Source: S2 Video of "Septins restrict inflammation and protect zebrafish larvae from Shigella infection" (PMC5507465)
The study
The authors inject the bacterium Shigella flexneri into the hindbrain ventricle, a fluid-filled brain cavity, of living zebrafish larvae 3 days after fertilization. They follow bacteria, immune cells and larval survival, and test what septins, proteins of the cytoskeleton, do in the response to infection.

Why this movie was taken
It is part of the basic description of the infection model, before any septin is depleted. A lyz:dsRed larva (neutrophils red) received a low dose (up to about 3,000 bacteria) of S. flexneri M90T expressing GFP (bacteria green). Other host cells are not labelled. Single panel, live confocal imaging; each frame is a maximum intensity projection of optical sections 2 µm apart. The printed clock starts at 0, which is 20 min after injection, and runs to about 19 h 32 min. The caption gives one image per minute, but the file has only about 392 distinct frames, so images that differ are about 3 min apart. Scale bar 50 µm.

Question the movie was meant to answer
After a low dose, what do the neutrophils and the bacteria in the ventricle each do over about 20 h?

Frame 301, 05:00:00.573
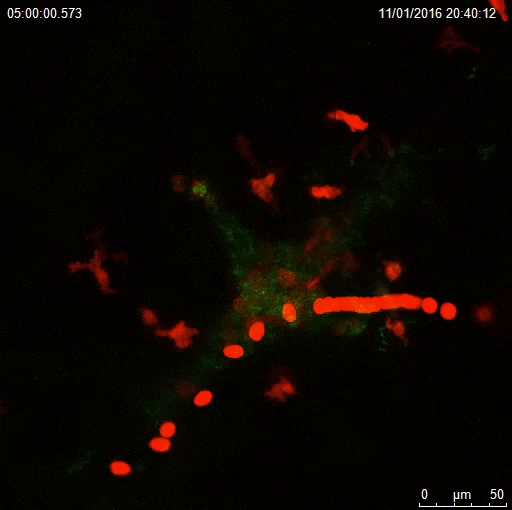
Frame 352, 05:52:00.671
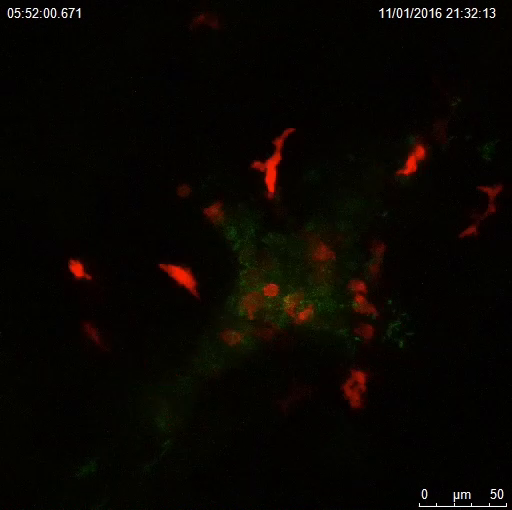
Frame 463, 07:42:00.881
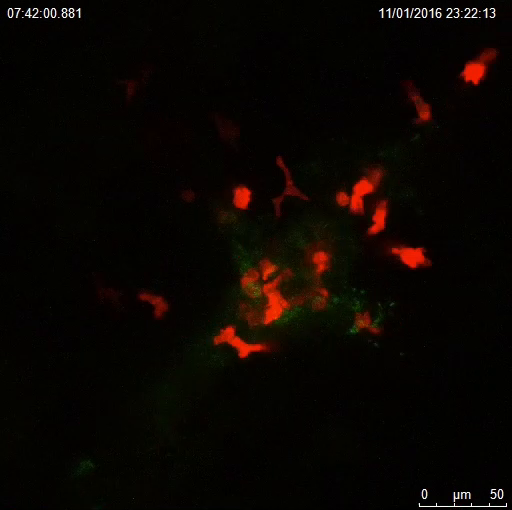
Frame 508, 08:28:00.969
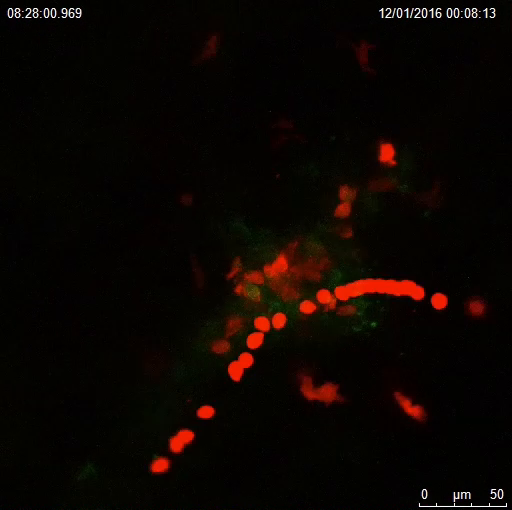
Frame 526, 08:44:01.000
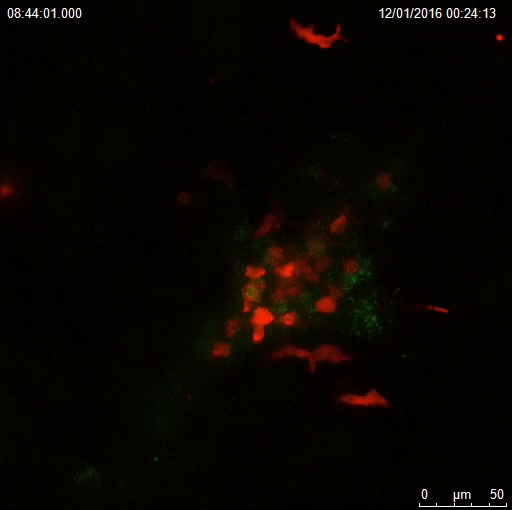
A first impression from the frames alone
Drifting neutrophils retrace almost the same path hours apart and slow at the same place, directly over the flank bacteria. Seen: the rows of smooth dsRed ovals at 5:00, 8:28 and 10:42 nearly superimpose over more than 200 µm. In each, spaced profiles fuse into a bar on the same stretch beside the core, where the flank bacteria sit. Known: ventricular fluid in zebrafish is moved by cilia and heartbeat, and Shigella cannot swim. Inference: this is a stable streamline with a slow zone. That zone may deposit bacteria and cells, which would explain why the late bacterial niche forms here. A blood vessel crossing the field would also give repeatable tracks, but blood flow would usually be much faster than this spacing suggests.

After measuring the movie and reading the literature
Neutrophils repeatedly slide along one fixed forked route
In one infected fish larva, and similarly in a second, rounded neutrophils move for hours along the same forked track beside an infected brain cavity; parts of the track run outside the visible cavity, so a vein is a likely route, but no vessel was labelled.

What cannot be tested comes first: the files have no vessel marker, depth, section timing or travel direction. The route is seen; its nature is inferred.

Rounded neutrophils really do cross this larva along one repeated route. The rows at 5:00, 8:28 and 10:42 each appear in one image and are gone 2 min later. Over a 241 um path, all three pairs lie a median of 5-8.5 um apart, about a cell width. In all three, profiles merge into a bar on nearly the same stretch, 95-100% covered against 50-59% on the stem.

That stretch is not always slow. Only 3 of 15 rows measured on the path fuse there; in frame 709 the gaps there are larger than on the stem, and frame 381 fuses elsewhere. The bar mostly runs beside the late bacteria, 9-29 um from the brightest green in projection.

Pooling transient smooth profiles reveals a Y: two arms join one stem. Round transients there are rare in hours 0-3, frequent in hours 4-12 and nearly absent from hour 15, although the corridor was drawn after the fact and late dimming may contribute. Of 126 round profiles, 36-72% lie outside the cavity outlined by late green, depending on threshold, and both arms run past it. Against this, the median is only 0.7 um outside, and the bar and much of the stem overlie the cavity. A forked track also recurs in S6, 1 of 5 other movies opened, mostly over dark tissue, with its lower end near a second green region.

A vein fits the arms better than a streamline confined to the ventricle. The middle cerebral vein lies at the midbrain-hindbrain boundary (PMC13078597), and the stem points toward the head. Slow spacing was the argument against blood, but mouse leukocytes roll at about 7 um/s after LPS (PMC3919751). Ventricular flow has similar speeds (PMC12344991), so speed cannot decide. I put venous rolling or slow venous transit at about 50% and ventricular drift at about 33%. Trains of several cells could mimic slowing.

The proposed link between slow flow and bacterial persistence is untested here and not supported by position. The paper's text, Fig 1 and S1 Fig report no such track; the Fig 2E image was not opened. The result is a real repeated pattern in one larva with a likeness in a second, most likely a new setting for known behaviour. A vessel reporter with fast single-plane imaging would settle it.

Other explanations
1. Ventricular fluid streamline with a slow zone (first reader), about 33%. For: ventricular flow is patterned and modelled up to about 28 um/s at 2 dpf (PMC12344991); the bar and much of the stem overlie the cavity in projection. Against: both arms continue beyond the outlined cavity; few round cells on the route before 4 h although neutrophils were present. The outline may miss clear fluid.
2. Active crawling along a wall or tract, about 5%. Against: random migration in the larval head is about 6 um/min (PMC8453019), far too slow for >200 um within 2 min if a row is one cell; profiles are smooth ovals.
3. Trains of several cells (about 30% for at least some rows; compatible with 1 or the vessel reading). For: waists and small profiles along the bar of frame 643. It would make the bar a cell-number effect, not slowing. Untested.
4. Axial motion relative to the moving focal plane alters which parts of a track are seen. Untested without raw stacks.
5. Repeated-frame artefact: excluded.
6. Deposition by slow flow made the late bacterial niche: under 5%, and untested. The bar is offset from late green, and S6 bars are away from its main bacterial mass, though one end is near a smaller green region.

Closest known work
Nearest opened: PMC3919751, leukocytes rolling in mouse mesenteric veins and slowed by LPS. Same: repeated passage along a venous route, slower in inflammation. Differs: mouse, imaged directly, no brain infection. What would be new is only the setting: a recurrent forked track beside an infected zebrafish hindbrain ventricle.
PMC13078597 (opened): zebrafish MCeV, MsV, DLV and PCeV anatomy; no neutrophils or infection; its figures could not be viewed.
PMC12344991 (opened): ventricular flow at 2 dpf; similar speeds; tracers and model, no cells or infection.
PMC8453019 (opened): zebrafish neutrophil trafficking with CD18 loss; tail wound, no brain veins.
PMC10184671 (opened): Shigella-neutrophil imaging in the hindbrain ventricle; no flow or vessel finding in the passages returned.
PMC4915066 and PMC4992281: search openings only, not opened.

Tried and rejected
Resolving profiles inside bars from outline or intensity: failed, display saturation. Transient-area detection in other movies: dominated by crawling cells, not used. Strict multi-bead detection in S6: 4 profiles only, not relied on. Finding a vessel wall in the mean background: cavity outline seen, no vessel wall seen, which neither supports nor excludes a vessel. Direction of travel was not recovered. Brightness contrast between moving cells and core neutrophils was judged by eye and is not used as a depth measurement.

